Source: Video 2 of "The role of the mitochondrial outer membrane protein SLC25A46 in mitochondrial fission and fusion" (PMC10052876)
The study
The authors knock out SLC25A46, a mitochondrial outer membrane protein, in immortalised human fibroblasts, put back the normal protein or disease variants, and examine mitochondrial shape, protein complexes and lipids. They also image where the protein sits on mitochondria.

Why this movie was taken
It belongs to the live-cell imaging of cultured human fibroblasts stably overexpressing SLC25A46 tagged with GFP (green). Mitochondria are stained with MitoTracker Deep Red (shown in white). It is a magnified crop (single panel, 141 by 142 pixels) of a larger field, chosen to follow a few mitochondria closely. Imaging was by spinning-disk confocal with a 100x objective. The full recording was captured every 0.5 s for 1 min; this file has 38 frames, and which part of the minute they cover is not stated. No clock or scale bar is visible in the frames seen. The paper does not say whether these cells also carry endogenous SLC25A46.

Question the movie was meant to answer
Where is the SLC25A46-GFP signal on the mitochondria, and how does it relate to any changes in their shape or connections over time?

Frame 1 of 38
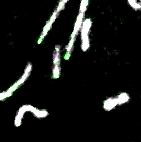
These fibroblast mitochondria form a network that is continually remodelled. Outer membranes fuse through mitofusins and inner membranes through OPA1, while DRP1 constricts and divides tubules, often where the ER crosses them. Motors, mostly on microtubules, bring ends and sides into contact. SLC25A46 sits in the outer membrane and, in other work, associates with MFN2, OPA1 and the MICOS cristae-organising complex (PMC5009808). The movie asks whether SLC25A46-GFP marks the places where mitochondria divide, join or change shape; MitoTracker Deep Red, taken up largely according to membrane potential, shows the mitochondrial body.

At the start, the organelles are a mix of long tubules and short, separate rods. SLC25A46-GFP overlaps MitoTracker along much of the tubules but dominates at the narrow free tips of the two long ones, most clearly as a cap on the tip nearest a short, unevenly stained mitochondrion. That cap could be a concentration of the protein, or outer membrane extending past a thin or weakly stained matrix; movement between channel exposures could also offset the signals. The short neighbour has a narrowed, dimmer middle, which may be a constriction, but one frame cannot show whether it will divide. The brightest bodies look saturated here, but a less saturated, wider recording of the same field shows almost no SLC25A46-GFP on the dumbbell-shaped or the curved mitochondrion. Neighbouring mitochondria therefore differ greatly in how much of the protein they carry.

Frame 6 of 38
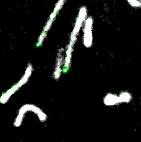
The long tubule beside the short mitochondrion is being transported lengthwise, probably by motors on a microtubule. Its SLC25A46-GFP tip leads and its rear end comes into view as the front advances, so the whole organelle moves rather than just its tip stretching. The cap varies in strength but stays at the leading tip. The other long tubule, which barely moves, also keeps SLC25A46-GFP at its tip, so motion between exposures is unlikely to be the whole explanation. A stable tip domain or a thin, matrix-poor end both still fit.

The leading tip now lies against the lower part of the short neighbour. This could be contact or tethering, but no continuous join or sharing of signal shows fusion. The neighbour faded in both signals before its lower end partly brightened, which suggests movement through focus more than depolarisation. Its earlier narrowed middle did not persist, so the possible constriction is now doubtful. The curved mitochondrion swings its splayed end inward to become an arch. An SLC25A46-GFP spot with little MitoTracker, away from any tubule, comes and goes within a few frames; it could be a vesicle, a mitochondrial fragment with little potential, or a tip passing through focus. The dumbbell-shaped mitochondrion remains joined at a clear waist, without dividing.

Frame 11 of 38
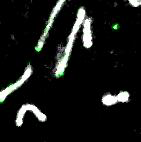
The long tubule pauses beside the short mitochondrion and even slips back slightly: its front and rear retreat together after frame 7, then both begin to advance again by frame 11. A stalled motor, opposing motors or a brief tether to the neighbour would each explain this. Its length stays the same to within about 5%, so no piece of the neighbour has clearly been added to it. The two are inseparable at the neighbour's lower end, which makes this a candidate docking or fusion site. SLC25A46-GFP weakens at the tip during the pause and spreads faintly over the neighbour's lower part, then is again strongest at the shared tip. Fused outer membranes would let the protein diffuse across, but tubules overlapping at different depths would look similar. The neighbour's upper part stays faint, so matrix mixing is not shown.

The other long tubule's SLC25A46-GFP cap weakens, with MitoTracker briefly extending beyond it, then returns. Its tip enrichment is therefore less stable than I suggested.

The isolated SLC25A46-GFP spot reappears from frame 8, still without evident MitoTracker; no budding was seen. The dumbbell's waist narrows, but its halves still touch.

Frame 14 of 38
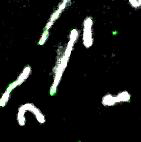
The long tubule has slid past the faint mitochondrion rather than joining it. After a slow start, its front and rear advance together with its length nearly unchanged, as expected of a motor-driven run along a microtubule. The faint neighbour stays behind alongside it, and the rear also pulls clear of the upright rod it had been touching. This makes my candidate fusion or docking site more likely a passing overlap, though brief tethering cannot be excluded.

The SLC25A46-GFP cap travels with the leading tip into open cytoplasm, so it belongs to this tubule's end rather than to the contact. It was already strong before the fast phase, and its lead over MitoTracker does not grow as the tubule accelerates, so exposure offset is unlikely to be its main cause.

At the lower-left tubule's bend, SLC25A46-GFP now dominates a narrowed, MitoTracker-poor stretch, a possible constriction or thin matrix. The dumbbell's bridge stays narrow, and its halves stay joined. The isolated SLC25A46-GFP spot drifts slightly, still without evident MitoTracker.

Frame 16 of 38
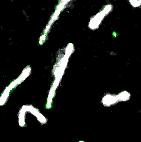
A second mitochondrion is now being transported, in the opposite direction to the long tubule. The upright rod swings its narrower end away and then runs off with that end leading and its blunt end trailing, as if motors pull from one tip. Opposed runs probably reflect kinesin and dynein, or microtubules of opposite polarity, but neither is labelled. The rod moves faster than the long tubule and shows no SLC25A46-GFP cap. The less saturated, wider recording shows almost none of the protein anywhere on the rod, so fast transport does not require visible SLC25A46-GFP, but the rod cannot test whether exposure offset creates the tubule's cap.

The long tubule keeps its length and its capped tip as it nears the arched mitochondrion, without touching it. The cap is no longer relative to MitoTracker than it was at slower speed. The faint neighbour again stays behind, supporting passage rather than fusion.

The lower-left tubule's bend has regained some MitoTracker and thickened, though it is still SLC25A46-GFP-rich; the possible constriction I noted there was not progressing to division. The dumbbell's halves remain joined, and the isolated SLC25A46-GFP spot persists.

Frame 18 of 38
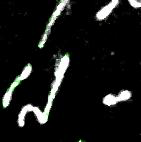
The long tubule's SLC25A46-GFP-capped tip has now met the free end of the arched mitochondrion, making a new candidate docking or fusion site. The signal lies at the junction on first contact, then looks like a weaker edge on the tubule's side, because bright MitoTracker masks it. In the less saturated, wider recording the cap remains at the tubule's end, while the arch shows no detectable SLC25A46-GFP before or just after contact. Outer-membrane fusion with free mixing should carry some of the protein into the arch, so contact is shown here but fusion is not. The arch barely shifts while the tubule's rear keeps advancing at nearly constant length, so sliding overlap remains possible.

A small SLC25A46-GFP rim also appears at the trailing tip. A fixed exposure delay would not readily produce fringes at both ends, though this one is brief.

The lower-left tubule's far end has drawn into view as its middle thinned again into an SLC25A46-GFP-dominated, MitoTracker-poor neck between thicker ends. Its recurrence near the bend revives the possible constriction, but the halves remain joined. The dumbbell's waist narrows further without dividing. The isolated SLC25A46-GFP spot shifts, then disappears, perhaps by leaving focus.

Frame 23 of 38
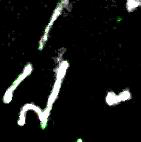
The long tubule pushes its tip across the end of the arched mitochondrion and then nearly stops. Between frames 18 and 19 its SLC25A46-GFP cap passes from the near side of the junction to just beyond the arch's end. The rear makes one last advance and then barely shifts, and the cap holds its place before edging further out at frame 23. The two organelles therefore cross or lie side by side and have not fused end to end. The halt could come from tethering, a motor stall or a local obstacle.

Bright MitoTracker makes the cap look like a pale edge at times, but the less saturated, wider recording shows it throughout, and shows no detectable SLC25A46-GFP spreading into the arch. The tubule's lower half becomes thicker and about a quarter richer in MitoTracker, as matrix entering through a fusion pore might produce. The arch does not dim in exchange, so refocusing or redistribution within the tubule is at least as likely.

The lower-left tubule straightens and its neck regains a little MitoTracker without dividing; the dumbbell also stays joined. The upright rod has left the field. A small SLC25A46-GFP spot reappears near its former path in the last three frames, possibly the earlier one back in focus.

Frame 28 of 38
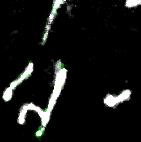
The long tubule resumes its slow advance and threads its tip further past the arched mitochondrion. Its pause was therefore temporary: rear and tip both move forward with little change in length, so sliding past remains the simplest account. The arch still shows no detectable SLC25A46-GFP in the less saturated, wider recording, some 5 s after contact, which argues against outer membranes that mix freely. Brief tethering, or fusion that holds the protein back, cannot be excluded.

The emerging tip becomes a small SLC25A46-GFP-rich bulb, joined to the tubule by a thin neck and bent from its axis. Motors pulling on the tip, or a constriction beginning behind it, could produce this shape; the bulb has not separated. In COS-7 cells, pulling forces can draw outer membrane into tubules with little or no matrix (PMC10998583), which would suit an end richer in outer-membrane protein than in MitoTracker. The bulb also contains MitoTracker, so the protein does not mark only a matrix-free end.

The trailing end thickens where it overlaps the faint neighbour, and SLC25A46-GFP appears there in the latest frame, too briefly to indicate fusion. The lower-left tubule's neck sharpens again near its thicker end but holds, as does the dumbbell. The isolated SLC25A46-GFP spot brightens, shifts and vanishes, perhaps by leaving focus.

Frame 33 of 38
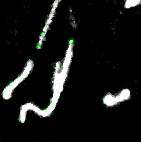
The long tubule reverses and appears to pull the arched mitochondrion with it, which suggests a mechanical join. The bulb first draws back into the junction, then the former trailing end runs forward past the faint neighbour, which stays behind. As it accelerates, the arch's near limb lifts and flattens while its far end holds, leaving one smooth, continuous curve. Simple sliding past now looks less likely: a firm tether, entanglement or membrane fusion would transmit this pull. The less saturated, wider recording favours a tether or entanglement, because the curve remains divided into a tubule that carries SLC25A46-GFP and an arch limb that shows none, about 8 s after contact. Matrix mixing remains unproven. A change of motor, probably kinesin versus dynein, would explain the reversal.

SLC25A46-GFP flickers at the new leading end before the fast run, then caps it. The joined end loses its bulb and its enrichment weakens, but a patch is present again beside the bend by frame 33. Both ends therefore carry the protein at once, which suits pulled or held tips in general rather than only the leading one. The lower cap also stayed ahead of MitoTracker while that end was drawing back, which exposure offset would not produce. Caps on the other long tubule and, briefly, the lower-left tubule, which barely move, agree. The lower-left neck refills, and the dumbbell stays joined.

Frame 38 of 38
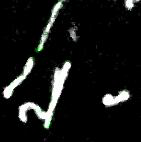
The long tubule reverses again and its SLC25A46-GFP-marked end re-emerges beyond the arched mitochondrion. The upper tip first holds still with its cap at full strength, touching a second faint mitochondrion that has come down beside the other long tubule. It then snaps back and loses its cap, as the lower end turns the smooth bend into a corner and finally a projecting tip. The arch now meets its side, so the smooth curve was not a simple end-to-end join. A tether or entanglement best explains the earlier pull; side fusion is possible, but in the wider recording the arch still has no detectable SLC25A46-GFP about 10 s after contact. Alternating or opposing motors probably drive the reversals.

SLC25A46-GFP is strong at both ends of the tubule while it is held under apparent tension, then is lost from the upper end on recoil and kept at the lower one. The cap's strength in a frame when its end was not advancing argues against exposure offset. The barely moving long tubule also keeps its cap. As the upper cap is lost, a very weak SLC25A46-GFP signal appears for one frame at the second faint mitochondrion's lower end; a fragment left behind is possible, but no separation is seen. The original faint neighbour stays beside the tubule. An isolated SLC25A46-GFP spot appears briefly beside the bright body at the field's edge. The lower-left tubule and dumbbell remain undivided, so this movie links the protein to tips and transient necks, without showing completed fission or proven fusion there.

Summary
Fibroblast mitochondria are moved by motors, mostly on microtubules, so their ends repeatedly meet and can then fuse, tether or separate. Here transport and contact dominate, with no completed division and no proven fusion. The file matches the last 38 consecutive frames of a 91-frame wider recording, which is less saturated. Times assume 0.5 s per frame, counted from frame 1; they would be about a third longer if those 91 frames fill the stated minute.

Over about 0–8 s, one long tubule moves past a faint neighbour at nearly constant length, pausing and slipping back slightly at 3–5 s, with an SLC25A46-GFP-rich tip in front. An upright rod runs the opposite way at about 7–9 s. At 8 s (frame 17) the tubule meets an arched mitochondrion, crosses its end by 9 s (frame 19) and nearly stops. By 13.5 s (frame 28) its tip forms a necked bulb beyond the arch. By about 16 s (frame 33) it has reversed and the arch's near limb has lifted with it, which suggests a mechanical link. By 18.5 s (frame 38) it has reversed again, and the arch meets its side, not its end. A lower-left tubule thins and later refills, and a dumbbell-shaped mitochondrion stays joined.

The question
The movie answers this partly. SLC25A46-GFP lies along some mitochondria and often dominates MitoTracker at free tips (frames 1, 11, 38), at a thin neck (frame 18) and at the necked bulb (frame 28). It is uneven between organelles: the arch, rod and dumbbell show almost none, even where the wider recording is unsaturated. The tip signal reaches the arch at first contact, so the protein is present at a contact site, which agrees with the video set's title placing it at fusion and fission sites. Yet the arch gains no detectable SLC25A46-GFP over about 10 s, so free outer-membrane mixing is not seen. The tip signal is not mainly exposure offset: its lead does not grow with speed, it persists on a retreating end, and it can mark both ends at once. Cause is not shown. Necks form without dividing, unlike the companion fission recording (Video 3), where a gap opens between SLC25A46-GFP-marked ends. Overexpression may alter localisation.

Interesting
1. SLC25A46-GFP concentrates at the moving tubule's ends, at both when it pulls on the arch (frames 33–34), and leaves the upper end on recoil (frame 35). It may collect where membrane is pulled or curved, or mark matrix-poor ends; in COS-7 cells, pulling can draw out outer membrane without matrix (PMC10998583). Confidence is moderate for enrichment and low for redistribution. Imaging another outer-membrane marker at the same time, plus photobleaching of a cap, would test this.

2. The lower-left tubule has an SLC25A46-GFP-rich, MitoTracker-poor neck from about frame 13 to frame 19; it is still thin at frame 22 and largely refilled by frame 33. It could be an aborted constriction, matrix movement or a focus effect. Confidence is low to moderate. Fast volumetric imaging with DRP1, ER and matrix markers, with and without DRP1 inhibition, would distinguish them.

3. The arch yields when the tubule reverses, yet the tubule's end later projects beyond the contact and the arch stays without detectable SLC25A46-GFP. This fits a side tether or entanglement better than fusion, unless the protein is held in place. Confidence is moderate for a mechanical link and low for fusion. Photoactivating a matrix protein in one partner would test content mixing, and mitofusin depletion would test whether the link needs mitofusins.

